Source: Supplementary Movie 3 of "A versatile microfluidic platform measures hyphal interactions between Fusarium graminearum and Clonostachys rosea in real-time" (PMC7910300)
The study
The authors built a microfluidic device in which two fungi grow towards each other from opposite inlets through 10 µm deep channels made of diamond-shaped segments, and filmed encounters between the biological control fungus C. rosea and the plant pathogen F. graminearum.

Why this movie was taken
It is a region of interest from a time-lapse of C. rosea strain 016, which carries no fluorophore, confronted with F. graminearum 8/1-wt-GFP, which expresses GFP constitutively, in channels filled with potato dextrose broth. The view is a diamond segment colonised by C. rosea, next to the zone where the two fungi meet. Top panel: phase contrast. Bottom panel: GFP-channel fluorescence of the same field in the false-colour "spectrum" lookup table, so colours code intensity (orange is low; yellow, then green, is higher). One image every 10 min for 19 h 30 min, 10x objective; clock in hh:mm, with 00:00 set before the two fungi first touched. Scale bar probably 50 µm (taken from the matching figure).

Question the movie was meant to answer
How do the C. rosea hyphae in this segment grow, and does the fluorescence signal here change over time, and where?

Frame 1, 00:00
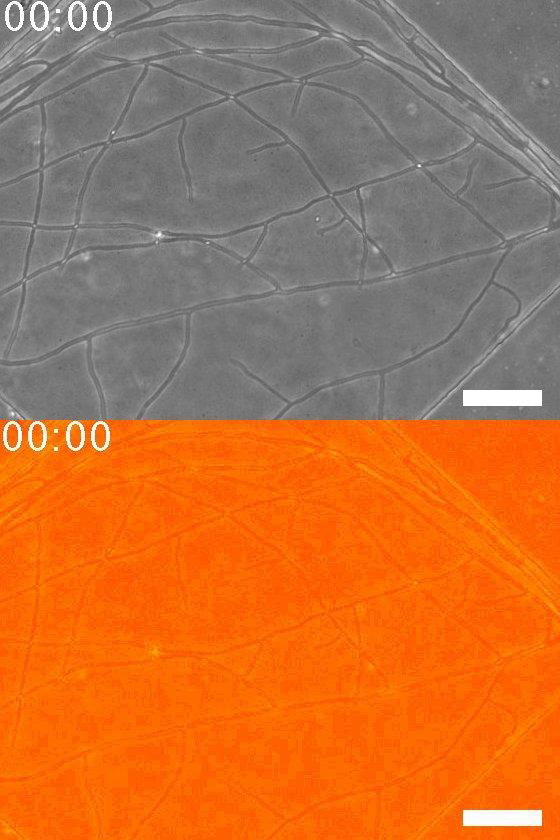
The segment holds a young, loosely woven mycelium of *Clonostachys rosea*, which has settled here before meeting *Fusarium graminearum*. Filamentous fungi like this extend only at their tips, where vesicles carried along the cytoskeleton deliver membrane and wall-building enzymes while turgor drives the tip forward. Branches arising behind the tips fill the space, and fusion between hyphae can turn a branching tree into a network that shares cytoplasm and nutrients.

That pattern is visible now. Long hyphae, roughly 3 µm wide, span the diamond, and thinner side branches leave them at steep angles, several ending freely in open medium. Other hyphae run bundled along the wall toward the corner, guided by the barrier. Some branches meet a neighbour end-on, possibly by fusion, but in a 10 µm deep channel many contacts could be simple crossings.

*C. rosea* 016 makes no fluorophore, so GFP here would have to originate in *Fusarium*. The signal is uniformly low, and the broth is no brighter than the material outside the channel. Many hyphae look slightly darker than the medium, and bright specks and wall outlines match refractile structures in phase contrast, so both are probably refraction rather than GFP. This is the baseline for asking whether the network fills in and whether its fluorescence changes after contact.

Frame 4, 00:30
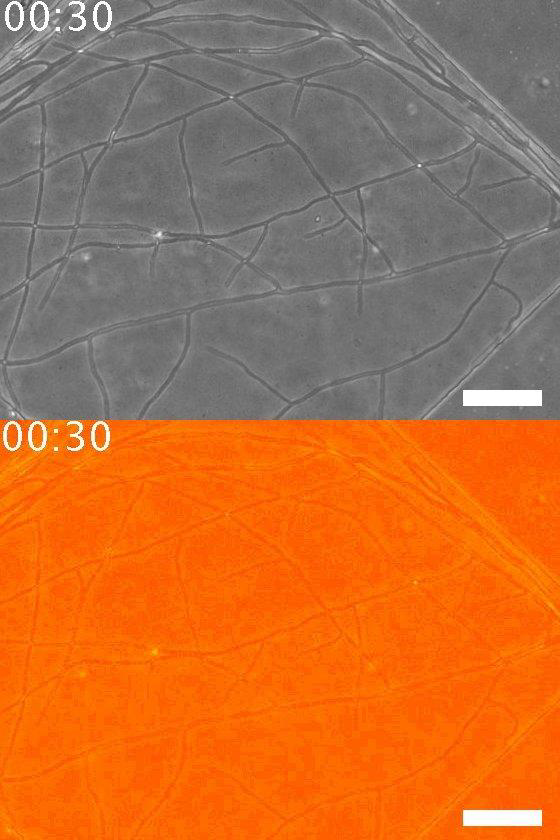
*C. rosea* is filling the gaps in its mycelium by extending side branches, while the trunk hyphae hold their positions, as expected when new wall is added only at the tips. Active tips advance about 15–30 µm in 30 min, or roughly 0.5–1 µm/min if the bar is 50 µm. Others barely move, including a short branch near the upper wall, so supply probably differs between tips. A new branch also emerges beside the phase-bright junction and reaches about 20 µm, adding another growing tip.

Several branches that seemed to end on a neighbour at the start have grown past it, so those contacts were crossings, not end-to-end fusions: the fungus can pass over or under itself even in this shallow channel. Two other tips have just met neighbours, one short branch joining an adjacent hypha at an angle and a longer one reaching the central strand. Either could be fusing, but cytoplasmic continuity isn't shown.

GFP-channel signal remains at baseline, with new hyphae no brighter than old ones, so growth alone has not raised it.

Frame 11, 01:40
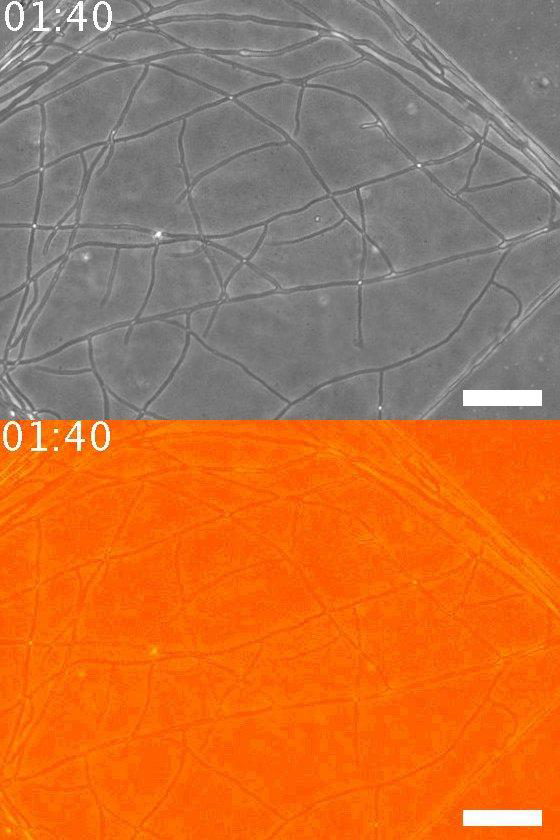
*C. rosea* keeps filling the gaps while its trunks stay put, but its tips increasingly behave differently. One branch hanging from a trunk in the mid-segment advances about 20 µm by 01:00, then stops with a rounded tip in open medium. Its neighbours keep growing, so nutrient exhaustion across the segment is unlikely; a local cause, such as lost vesicle supply to that tip, is my guess. The branch beside the phase-bright junction adds roughly 45 µm and crosses a trunk. New branches also appear, including one on the arched hypha near the upper wall, visible as a bud around 01:00–01:20.

Most contacts turn out to be crossings or to carry new branches. By about 01:00 hyphae extend beyond both contacts I offered as fusion candidates at 00:30. A lower branch that closes the gap to a trunk's side branch emerges on the other side by 01:10–01:20 and reaches the lower trunk, and a long lateral in the open centre meets its neighbour by 01:20 and shows a tip beyond it at 01:40. Near the corner, one short branch also grows past the hypha it met. Only the branch beside it reaches a branch point without emerging beyond, so it stays a candidate for fusion, though cytoplasmic continuity is not shown.

The GFP-channel signal remains at baseline throughout the thickening mycelium.

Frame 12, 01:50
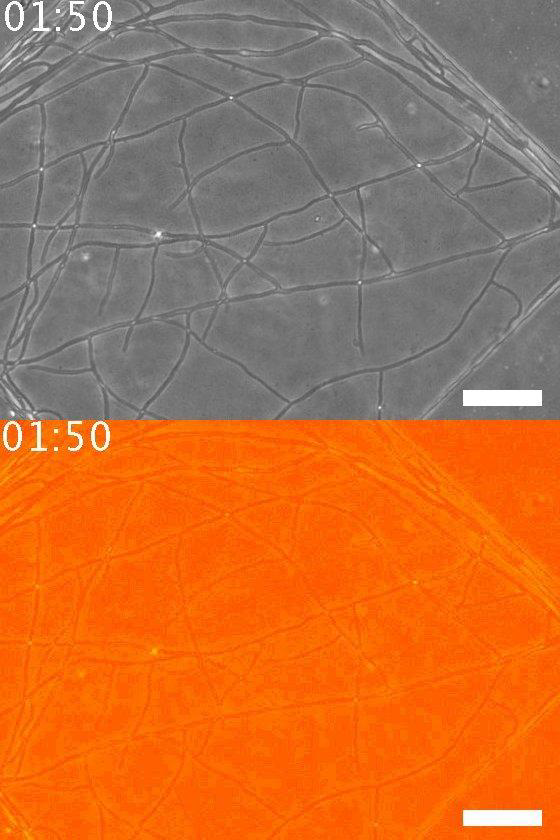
*C. rosea* is now closing the remaining gaps in its network, with most visible tips adding only about 2–6 µm in 10 min. The branch hanging from the arched hypha has reached the trunk below, at the point where another branch arises, and the long side branch at mid-segment now reaches, or almost reaches, its neighbour. Both could become fusions, which would let the hyphae share cytoplasm, but a touch alone cannot separate fusion from the start of a crossing.

The hanging branch with the rounded end, which I took as stopped, now has a thin tip advancing beside that swelling, so its arrest was probably temporary. Its apex may have rebuilt its vesicle supply along a slightly new axis. Another tip has met the channel wall and is creeping along it, deflected by the barrier.

GFP-channel signal stays at baseline, including at the new contacts.

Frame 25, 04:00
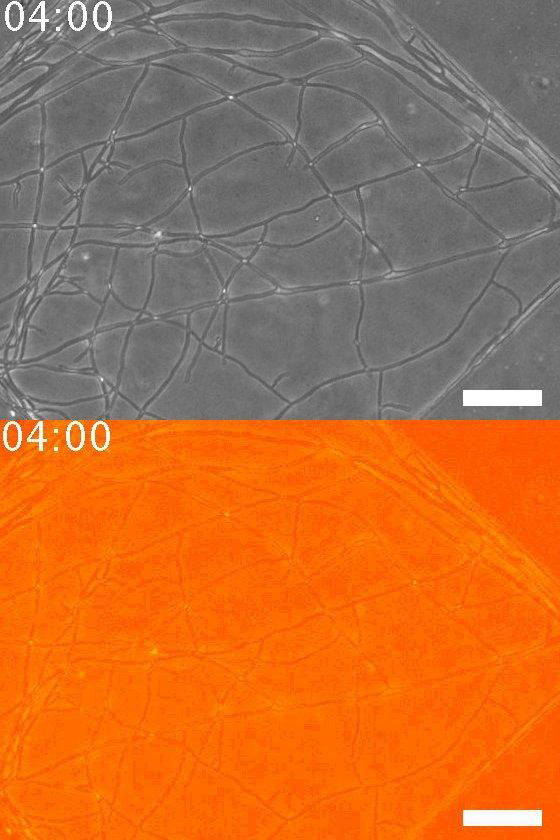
*C. rosea* is adding cross-links in the open centre and branching densely at the edge farthest from the corner. The short side branch on the arched hypha, probably the one that had barely moved earlier, turned toward the central trunk and grew roughly 35–40 µm to reach it by about 03:40. The hanging branch that had resumed growth reached the lower trunk around 02:30–03:00 and has not clearly grown beyond it since. That makes fusion more likely there, though shared cytoplasm is still not shown.

The other fusion candidate, where a branch from the arch met the trunk, looks weaker: a short hypha appeared beyond that contact by 03:00. It is either a delayed crossing or a new branch, and it then slowed.

At the dense edge, short forked branches cluster closely, suggesting that new tips are being made faster than any one tip extends.

No hypha here carries *Fusarium*-derived GFP, but from about 03:00–03:20 the broth itself brightens, faintly and evenly. The area outside the channel does not, so illumination drift is not the cause; something fluorescent is probably dissolving into the medium. In the wider companion movie, GFP-bright *Fusarium* tips enter this segment at about 03:30 from the side farthest from the corner and stop outside this view, so leakage from them or from *Fusarium* next door is a reasonable guess.

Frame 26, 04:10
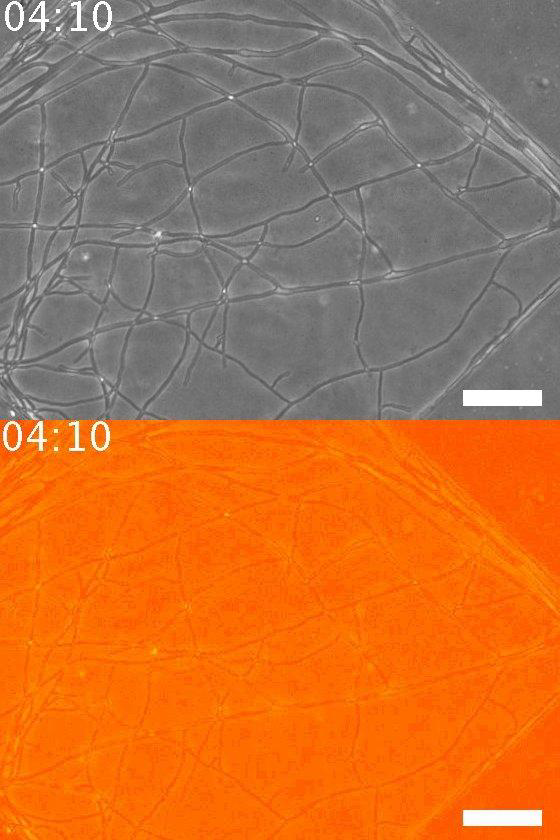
*C. rosea* is infilling slowly, with most short side branches adding only about 1–3 µm in 10 min while the trunks hold still. The clearest advance is in the forked cluster near the dense edge: one branch grows roughly 4–5 µm toward a trunk and nearly reaches it, just beside an existing crossing. A thin branch lower in that cluster probably gains a similar length. The tip running just below the central strand advances about 2–3 µm.

These laterals extend well below the 0.5–1 µm/min of the fastest early tips, probably because many tips now share the supply of vesicles, though local crowding or self-avoidance could also slow them. No clear new branch appears, so my suggestion that tips are being made faster than they extend gains no support here.

The short hypha past the arch-branch contact creeps at most 2 µm, leaving crossing versus new branch unresolved. No hypha or advancing tip stands out above the broth, whose faint, even rise continues.

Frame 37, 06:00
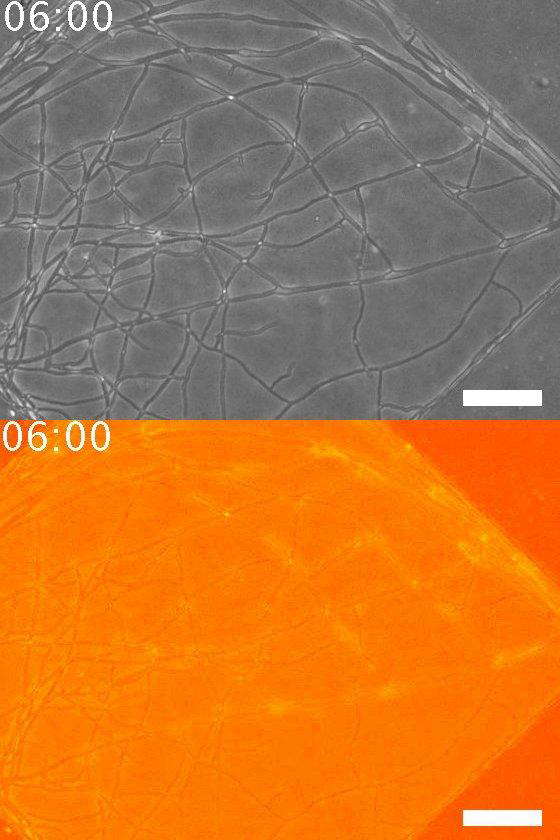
*C. rosea* has put out new laterals, filling the side farthest from the corner much faster than the corner itself. One branch below the central trunks grows about 30 µm into open medium at a fairly steady 0.3 µm/min, and short buds appear on older hyphae, two of them toward the corner. This renewed branching supports my earlier suggestion that the network keeps making new tips. The hypha beyond the arch-branch contact, which I described as slowing, extends about 25–30 µm and hooks at its end, so its tip had only paused.

Hyphae now depart from baseline in the GFP channel. Patches appear by about 04:40–05:00 and strengthen to 06:00 in the wall bundle and along stretches of older trunk near the corner, while fresh tips stay dim. The broth brightens as well, by at least as much, while the area outside the channel stays flat, so illumination drift explains neither. A stretch of upper trunk turns phase-bright between 04:00 and 05:00, so compartments are changing as the patches appear.

*C. rosea* makes no GFP, so *Fusarium* protein released into the broth may be entering or coating these hyphae; autofluorescence from aging or stressed compartments is an alternative. The blurred patches cannot separate inside from surface, and no *Fusarium* contact is visible here.

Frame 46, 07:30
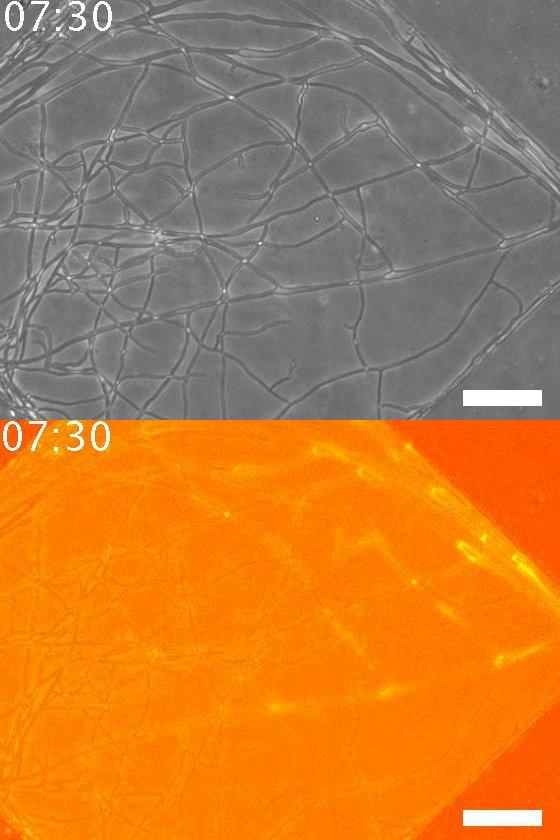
*C. rosea* is accumulating fluorescence in particular stretches of older hypha near the corner, while its tips grow slowly elsewhere. The patches already present at 06:00 strengthen where they are, most of all in the wall bundle, and several lie at branch points or contacts along one long trunk. The broth rises too, but less than the brightest patches, and the area outside the channel stays flat, so neither illumination drift nor overlying medium accounts for them. Because the patches don't travel along the trunk, they look more like local build-up than a front of protein spreading through shared cytoplasm; septa or vacuoles might confine it. Imported *Fusarium* GFP, surface deposits and autofluorescence from ageing compartments all remain possible.

New tips stay dim, so the signal doesn't follow growth. Farther from the corner, a stub near the centre lengthens by roughly 10–12 µm, and the hooked hypha beyond the arch-branch contact adds about as much. That is only about 0.1 µm/min, well below the early rates, and several short laterals barely advance. The trunks carrying signal remain intact in phase contrast, with no visible lysis.

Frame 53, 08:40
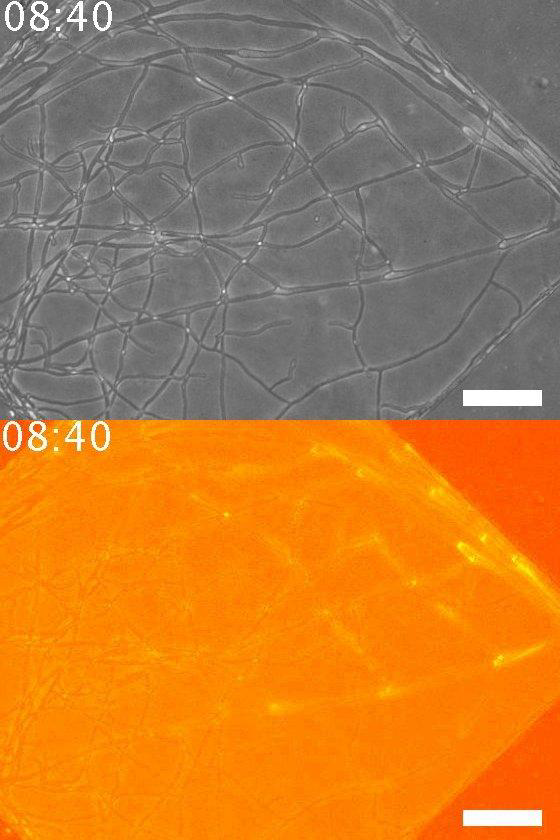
*C. rosea* is slowing to near standstill at most tips, while a few compartments in older hyphae look altered inside. The clearest advance is a stub on the vertical hypha nearest the corner, which reaches roughly 15 µm into open medium, and a new lateral buds from an upper trunk; the hooked hypha and the lateral below the central trunks gain only a few micrometres.

The phase-bright stretch of upper trunk beside its bright junction and the pale, outlined hypha along the upper wall were already altered when this interval began, and both persist. The branch linking the arch to the trunk turns paler during it. This suggests vacuoles enlarging or cytoplasm withdrawing, as fungi do when they recycle older compartments; stress or local death could look similar. So "intact" in my last note needs narrowing: walls hold, but contents are changing.

The fluorescent patches strengthen until about 07:50–08:00, then weaken, while the wall bundle stays brightest. The broth keeps brightening meanwhile and hyphal outlines stay as sharp, so dimmer illumination or drifting focus is unlikely. They still don't travel, and tips remain dim. Steady local accumulation is therefore too simple. Degradation or dilution may explain the fading, and whether the signal is *Fusarium* GFP or autofluorescence remains unresolved.

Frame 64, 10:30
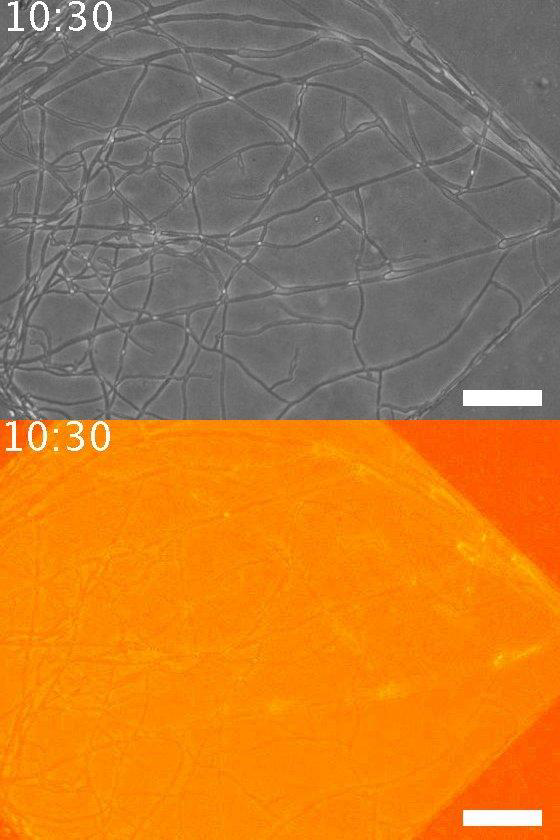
*C. rosea* resumes extension near the corner, so the near-standstill I described was only a lull. A new lateral from an upper trunk reaches about 40 µm, another short branch leaves the lower trunk, and a thin hypha now bridges the corner trunk and the lower wall. The lateral below the central trunks and the stub pointing toward it from the vertical hypha each grow about 10 µm and close the gap between them by about 09:50. That head-on approach resembles mutual homing, the usual prelude to fusion, but by 10:10 a tip has emerged beyond the meeting and grows on toward the lower trunk. At least one hypha therefore probably passed the other, and fusion is not supported.

The fluorescent patches fade where they are, clearly from about 09:40. By 10:30 most have lost half or more of their peak contrast, including the wall bundle and corner trunk. The broth stays near its brightest so far, so dimmer illumination is not the cause. New branches carry no obvious signal, so there is no sign of it moving into them. Breakdown, dilution or quenching of *Fusarium* GFP would fit; so would loss of transient autofluorescence. A slight focus change may contribute. The parent trunks still support growth, which argues against widespread death.

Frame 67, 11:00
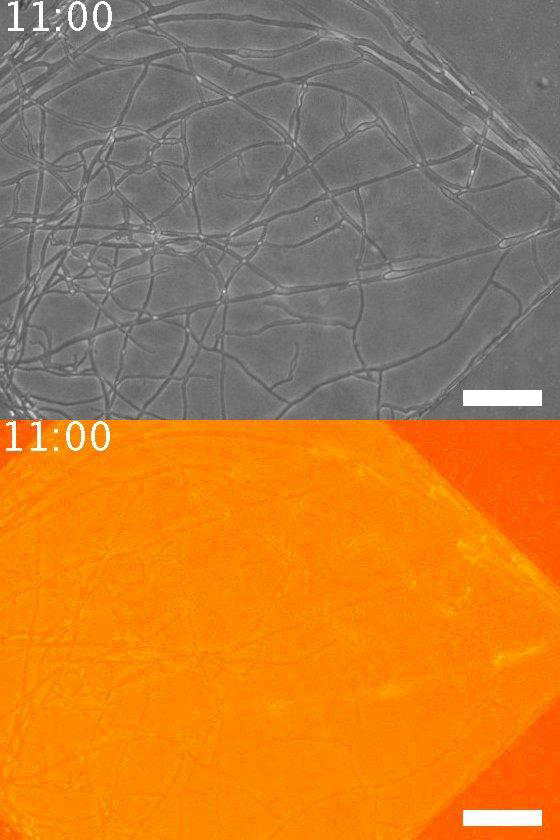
*C. rosea* keeps the corner network alive by extending a few free tips. The lateral leaving the upper trunk and the short branch beside the lower trunk each advance roughly 10 µm in 30 min, about 0.3 µm/min, and the tip that grew past the head-on meeting below the central trunks adds about 8 µm. The hooked hypha and most other laterals gain little or nothing. This unequal growth still suggests that supply differs between tips.

Below the central trunks, the hypha beyond the meeting can now be followed up toward the trunk as a continuous, lengthening strand, which further weakens any case for fusion there.

The fluorescent patches keep fading in place. Those along the lower trunk are below half their peak contrast but still visible, and the wall bundle and the corner trunk retain some signal. The medium also dims slightly, so illumination may contribute, but the patches lose local contrast too, as breakdown or dilution of *Fusarium* GFP, or loss of autofluorescence, would predict. The growing tips show no obvious signal, so transfer into new growth remains unsupported.

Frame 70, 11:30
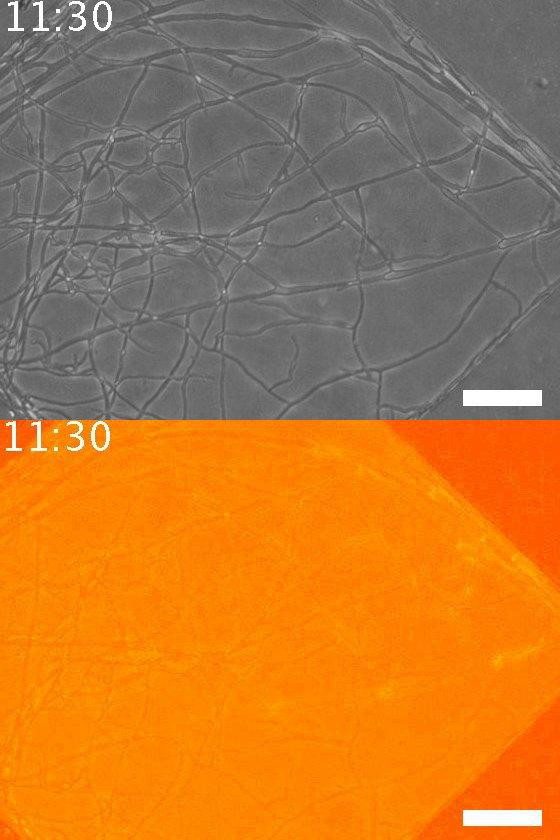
*C. rosea* has almost stopped extending at most tips, and its network is nearly fixed for this half hour. The clearest growth is below the central trunks: the tip beyond the head-on meeting adds about 7 µm toward the lower trunk, a free-ended hypha nearby creeps about 4 µm into the gap, and a new tip appears from a lower hypha by about 11:20. The lateral from the upper trunk and other short laterals gain perhaps 1–3 µm or nothing, and the trunks keep their outlines, with no new collapse or lysis. Earlier lulls reversed, so this may be another pause, probably with vesicle supply too low for most tips, though crowding could also restrain them.

The fluorescent patches don't fade smoothly. Those on the lower trunk persist through about 11:20 and are weaker by 11:30, while the corner trunk and the wall bundle decline more gently. A drop within one 10-min step could partly reflect focus or illumination, but it continues the longer decline. No signal appears in the creeping tips or elsewhere in compensation, which fits loss in place better than movement, whether the source is *Fusarium* GFP or autofluorescence.

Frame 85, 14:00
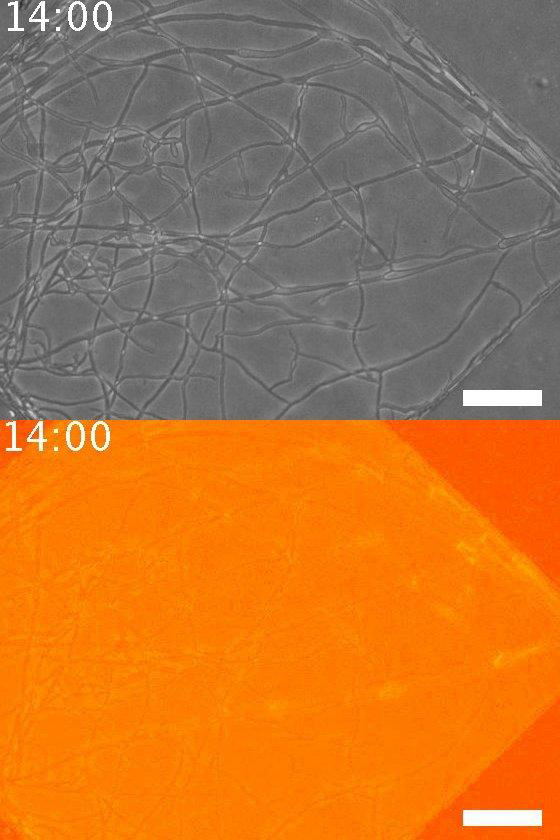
*C. rosea* ends its lull with a burst of branching from older hyphae near the corner, rebuilding growing tips rather than extending its trunks. From about 12:40–13:10, the junctions send out thin branches: one rises from the lower trunk's fork and another descends from the junction nearest the corner, each reaching about 25 µm at roughly 0.3 µm/min. The short branch beside the lower trunk also resumes and runs along it toward the corner, meeting it there by about 12:50–13:00. Reserves recycled from older compartments could fund this growth, but that is a guess. A branch lower in the segment grows about 30 µm to reach the free-ended hypha there by 13:30, and a stub hanging from a side hypha touches the hooked hypha by 14:00; both are new fusion candidates.

The lateral below the central trunks has a tip beyond the vertical hypha by 12:20, another crossing.

The fluorescent patches partly recover at their old sites, so my "loss in place" was too final. The medium dims slightly meanwhile, arguing against brighter illumination, though focus could contribute. Some patches lie near the branching junctions, suggesting living hyphae there, yet new tips stay dim. *Fusarium* GFP and autofluorescence both remain possible.

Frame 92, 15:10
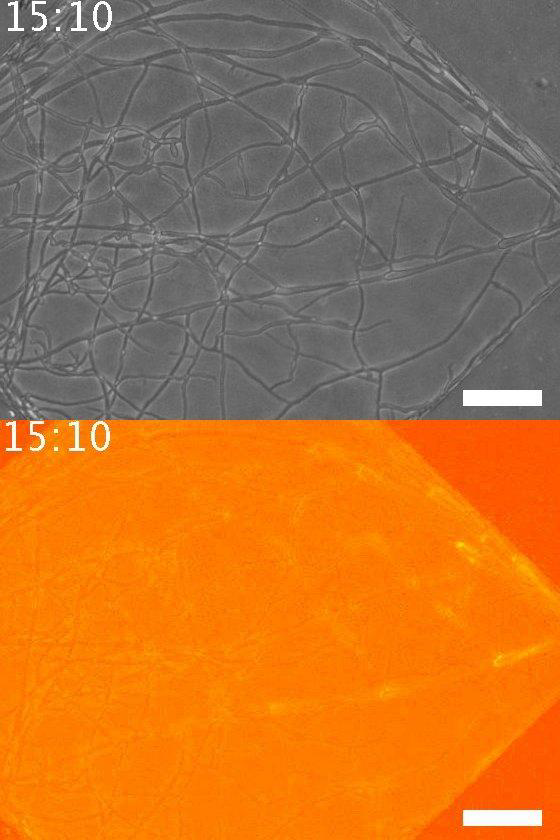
*C. rosea* is turning its recent burst of branches into cross-links. The branch descending from the junction nearest the corner grows roughly 11 µm and meets the hypha along the lower trunk by about 15:00, without clearly passing it. Fusion would create a shortcut for cytoplasm, but this could be only a contact. The opposing branch from the lower trunk's fork advances about 13 µm into open medium, and the tip beyond the vertical hypha adds about 10 µm. These rates, near 0.1–0.2 µm/min, suggest limited supply to the tips while the trunks hold still.

The fluorescent patches now strengthen at their old sites, most clearly from 14:50, in the wall bundle, the corner trunk and the lower-trunk junctions. The surrounding medium does not rise comparably, although sharper focus could add contrast. Renewed *Fusarium* GFP uptake or deposition would fit; so would autofluorescence from recurrent compartment changes. New branches remain dim, even where one leaves a brighter junction, so spread into growing tips is still unsupported.

